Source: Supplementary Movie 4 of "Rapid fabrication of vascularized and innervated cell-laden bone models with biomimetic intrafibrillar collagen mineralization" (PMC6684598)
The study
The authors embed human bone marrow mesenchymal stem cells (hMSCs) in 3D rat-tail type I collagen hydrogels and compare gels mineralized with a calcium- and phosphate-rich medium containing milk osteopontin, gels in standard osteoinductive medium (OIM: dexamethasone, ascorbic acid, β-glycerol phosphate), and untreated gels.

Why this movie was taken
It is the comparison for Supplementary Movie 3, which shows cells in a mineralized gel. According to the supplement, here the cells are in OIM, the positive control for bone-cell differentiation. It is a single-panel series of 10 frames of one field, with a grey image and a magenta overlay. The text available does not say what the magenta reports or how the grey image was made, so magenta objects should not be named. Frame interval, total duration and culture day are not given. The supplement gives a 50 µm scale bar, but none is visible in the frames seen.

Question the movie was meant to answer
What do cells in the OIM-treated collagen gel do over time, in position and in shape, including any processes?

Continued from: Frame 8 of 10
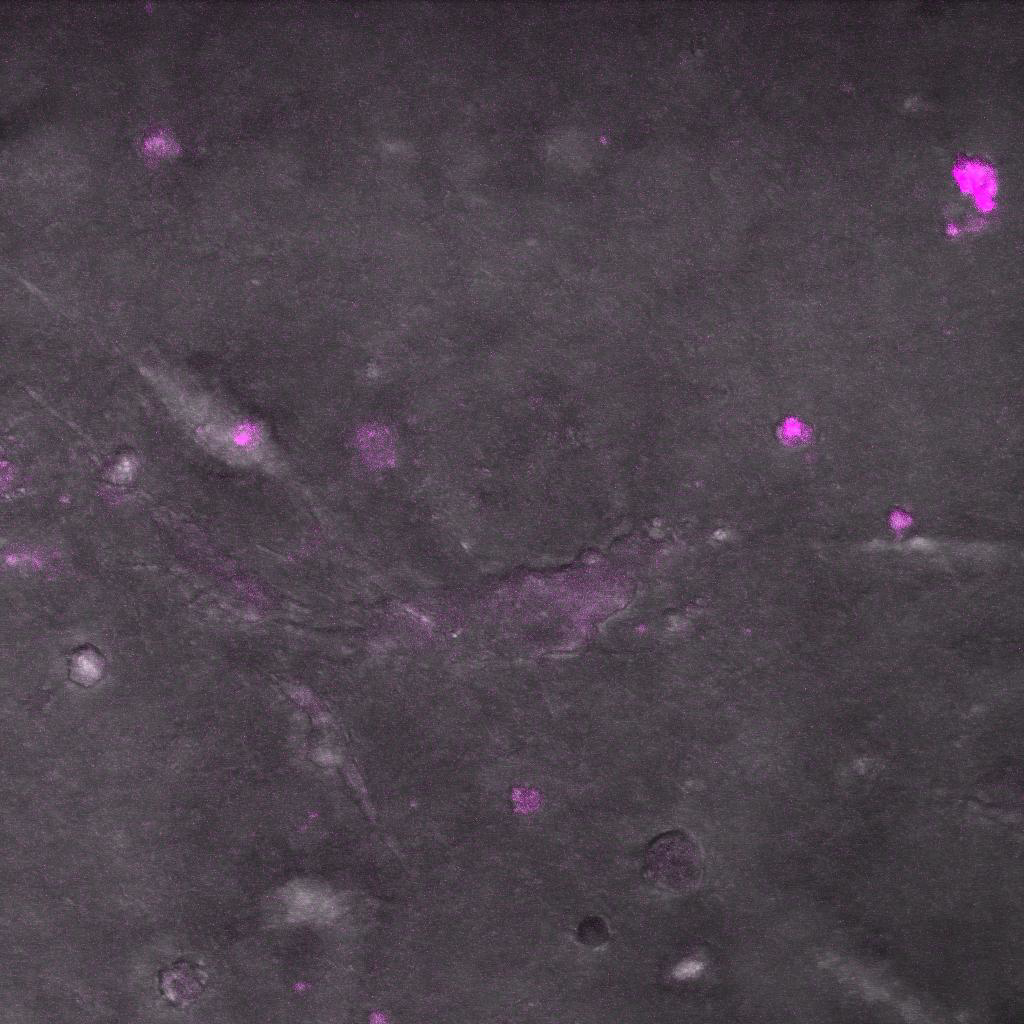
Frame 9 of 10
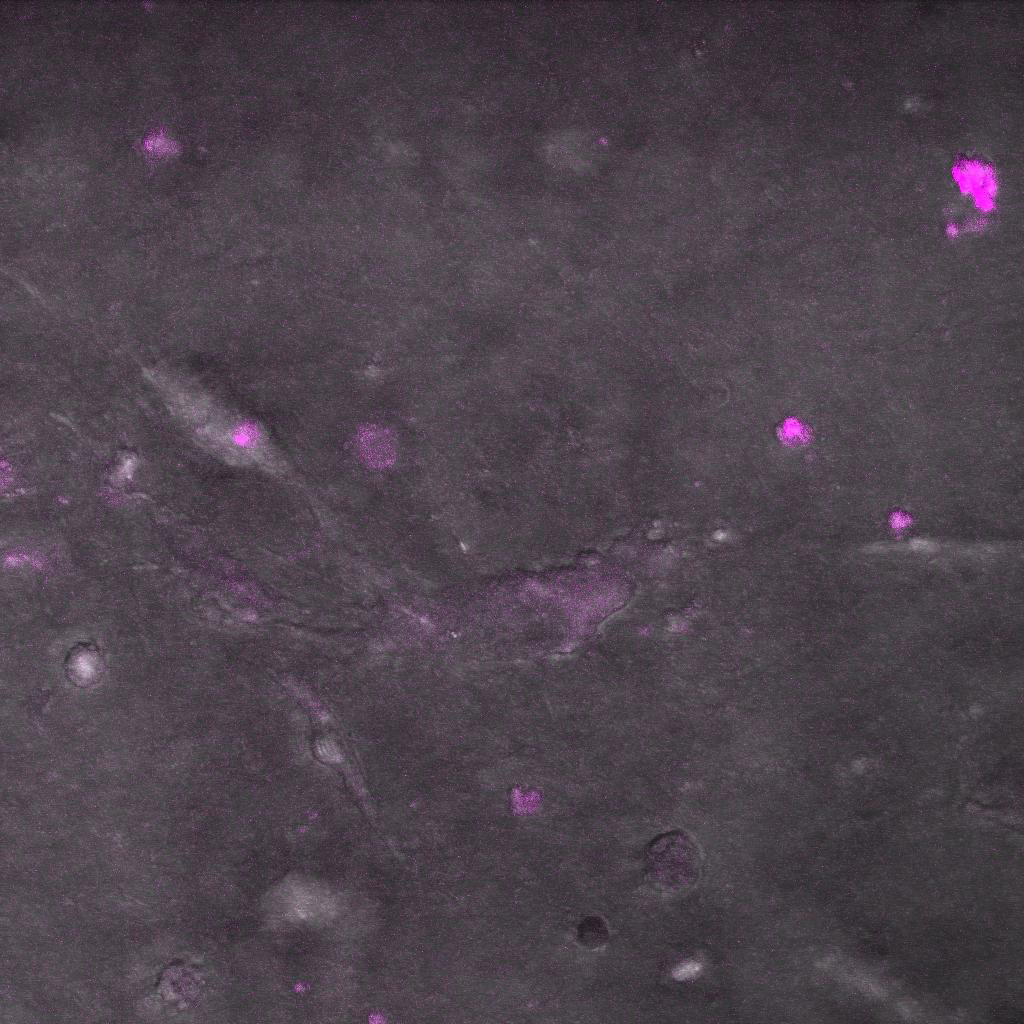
The small stromal spindle has gathered its flank swellings into one smooth, sharply outlined oval at mid-length, with thin tapers on both sides. The oval lies about where the brightest bulge was and neither end has clearly moved, so the cell is still rearranging its contents without advancing. The oval could be the nucleus, usually the stiffest part of a cell in a tight collagen gap, or cytoplasm bunched by cortical contraction; without a nuclear marker I cannot tell, and a focus change may have sharpened its rim.

The large cell stays anchored. The rounded bump at its far end and the hump on its upper margin are both still there, little changed, although the edge between them is less distinct. These are therefore lasting swellings on the scale of this movie rather than one-frame bumps, though with the interval unknown each could have collapsed and refilled between frames.

The upper spindle's extension now appears as a fainter, more continuous band toward the large cell, and the curved line from the neighbouring cell remains clear; contact is unproven for both. The compact body beside the upper spindle has narrowed again, suggesting repeated shape changes or tilting.

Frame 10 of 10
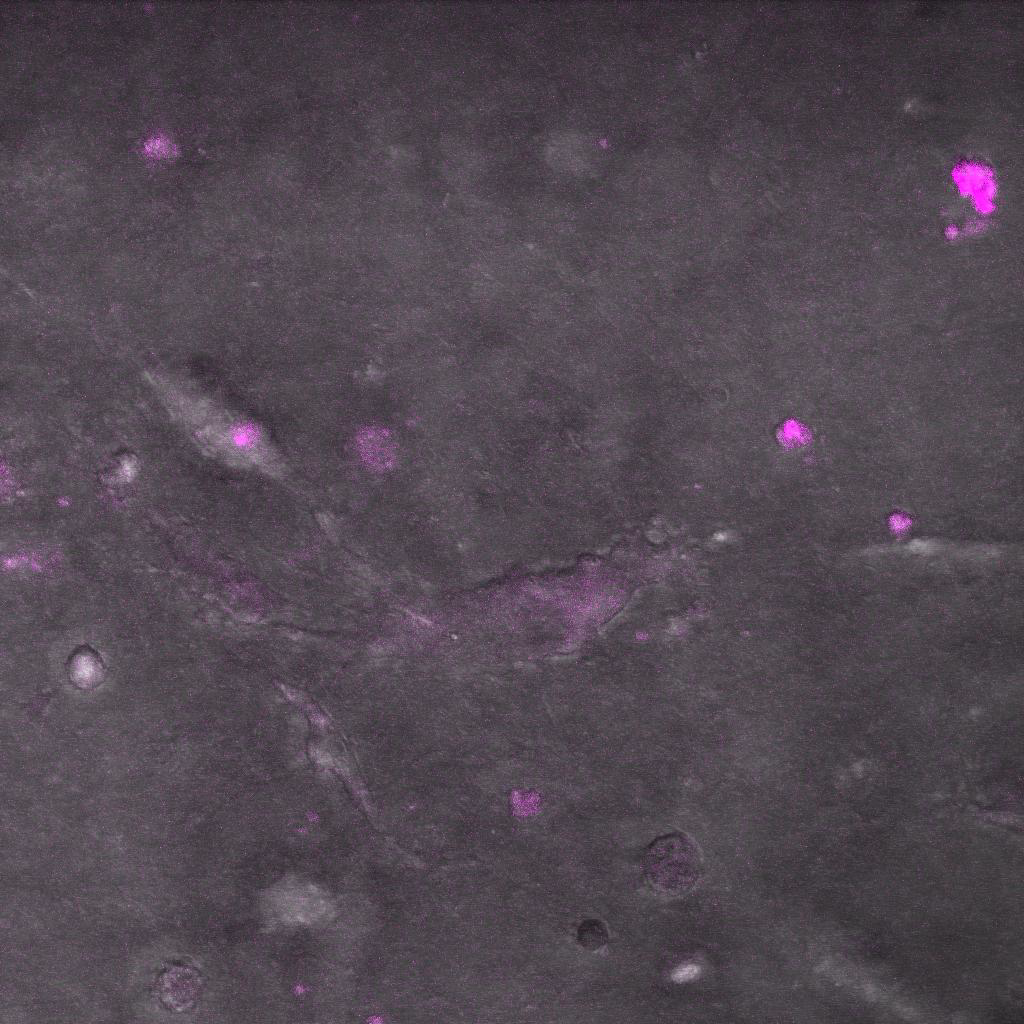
The small stromal spindle has spread its mid-length oval back into a longer, less sharply bounded body, so it ends the series still redistributing its contents. Neither end has clearly travelled, though the taper nearest the neighbouring cell and the strand beyond the opposite end are crisper. A bright bulge remains where the oval was. Cortical contraction may have eased there, or the oval, perhaps the nucleus, may have slipped out of focus.

The large cell stays anchored, still carrying its far-end bump and upper-margin hump. Its curved edge has hardly moved, so that lobe has not been extended again. The upper spindle's extension now bears a small swelling partway toward the large cell, perhaps cytoplasm moving along the process or a segment entering focus. The neighbour's curved line toward the large cell is still present; contact remains unproven for both. The compact body beside the upper spindle is rounder again.

Over these ten frames, the cells reshape repeatedly but mostly hold position. The small spindle alone translocated a short way, the large cell withdrew one lobe, two compact bodies closed up until one disappeared from view, and a round body abruptly lost its rim and never regained it. No branched process network formed.

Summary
Human marrow stromal cells in a collagen mesh generally hold it at several points and pull on it with actomyosin, so they can reshape continuously without travelling. Times are frame numbers, because the interval is unknown. The large spread cell kept its centre from frame 1 to 10. The lower lobe of its far end pulled back, mainly over frames 4–8, leaving a sharp inward-curving edge. Rounded, bleb-like swellings sat on its upper margin and, from about frame 4, at its far upper corner until the end.

The small spindle moved. Its rear drew in over frames 3–6, by roughly 40% of its starting body length, and its contents gathered ahead of a narrow neck. The neck widened in frame 6, and the body lengthened along an existing strand in frame 7. Its ends then nearly stalled in frames 8–10 while it became lumpy, oval and elongated again. Rear contraction pushing cytoplasm through tight collagen probably explains this, though force was not measured. Most compact bodies kept their places, so gel drift cannot account for it. Two compact bodies near the upper spindle closed on each other until the smaller was lost from view in frame 6. One round body abruptly lost its rim in frame 4. Differentiation was not shown.

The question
In OIM-treated gel, most visible cells hold position while changing shape, mainly at edges and ends. The small spindle clearly moved a short way, and its long axis turned by roughly 35° (compare frames 1 and 10). Its forward strand persisted while its side strand disappeared by frame 5. A curved line from the neighbouring cell toward the large cell became clear in frame 7 and stayed; this line, and the upper spindle's extension, could be processes, collagen or structures entering focus. No branched network formed.

In the mineralized-gel movie, long straight processes are visible from the first frame to the last, while cell bodies also reshape and at least one tapers and shifts. The clear difference between the two fields is therefore in the processes, not in whether cells move. With one field each, unknown intervals and unequal contrast, this cannot establish a treatment effect. Shape change and limited movement are clear here; speed, process growth and contact are not.

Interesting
First, the small spindle drew in its rear, stretched, and bunched again while turning (frames 3–10). It may be finding a path through collagen pores. I am fairly confident of the shape sequence, less so of its cause. Nuclear and F-actin labels with collagen reflection z-stacks, plus myosin or matrix-protease inhibitors, would test this.

Second, the round body below the large cell lost more than half its optical contrast between frames 3 and 4, gained about half again in overlay signal, and stayed that way without moving, while a nearby sphere kept its sharpness. Membrane failure of a rounded cell is the likeliest reading, but the overlay is unidentified and a depth change of that body is possible. A viability dye, a caspase reporter and z-stacks would decide.

Third, the large cell combined lobe withdrawal with lasting rounded swellings at the same end. Blebs are inflated by actomyosin-generated pressure and usually retract as a cortex reforms beneath them (PMC9337749); swellings seen in frame after frame could be repeated blebs, stable ones, or a response to lost adhesion or imaging stress. The withdrawal is well supported, the name bleb less so. Membrane and cortex labels, adhesion markers, ROCK inhibition and a lower light dose would separate these. The angular cell near the lower edge also stayed scalloped from frame 2 to 10; neither its division nor its death was seen.

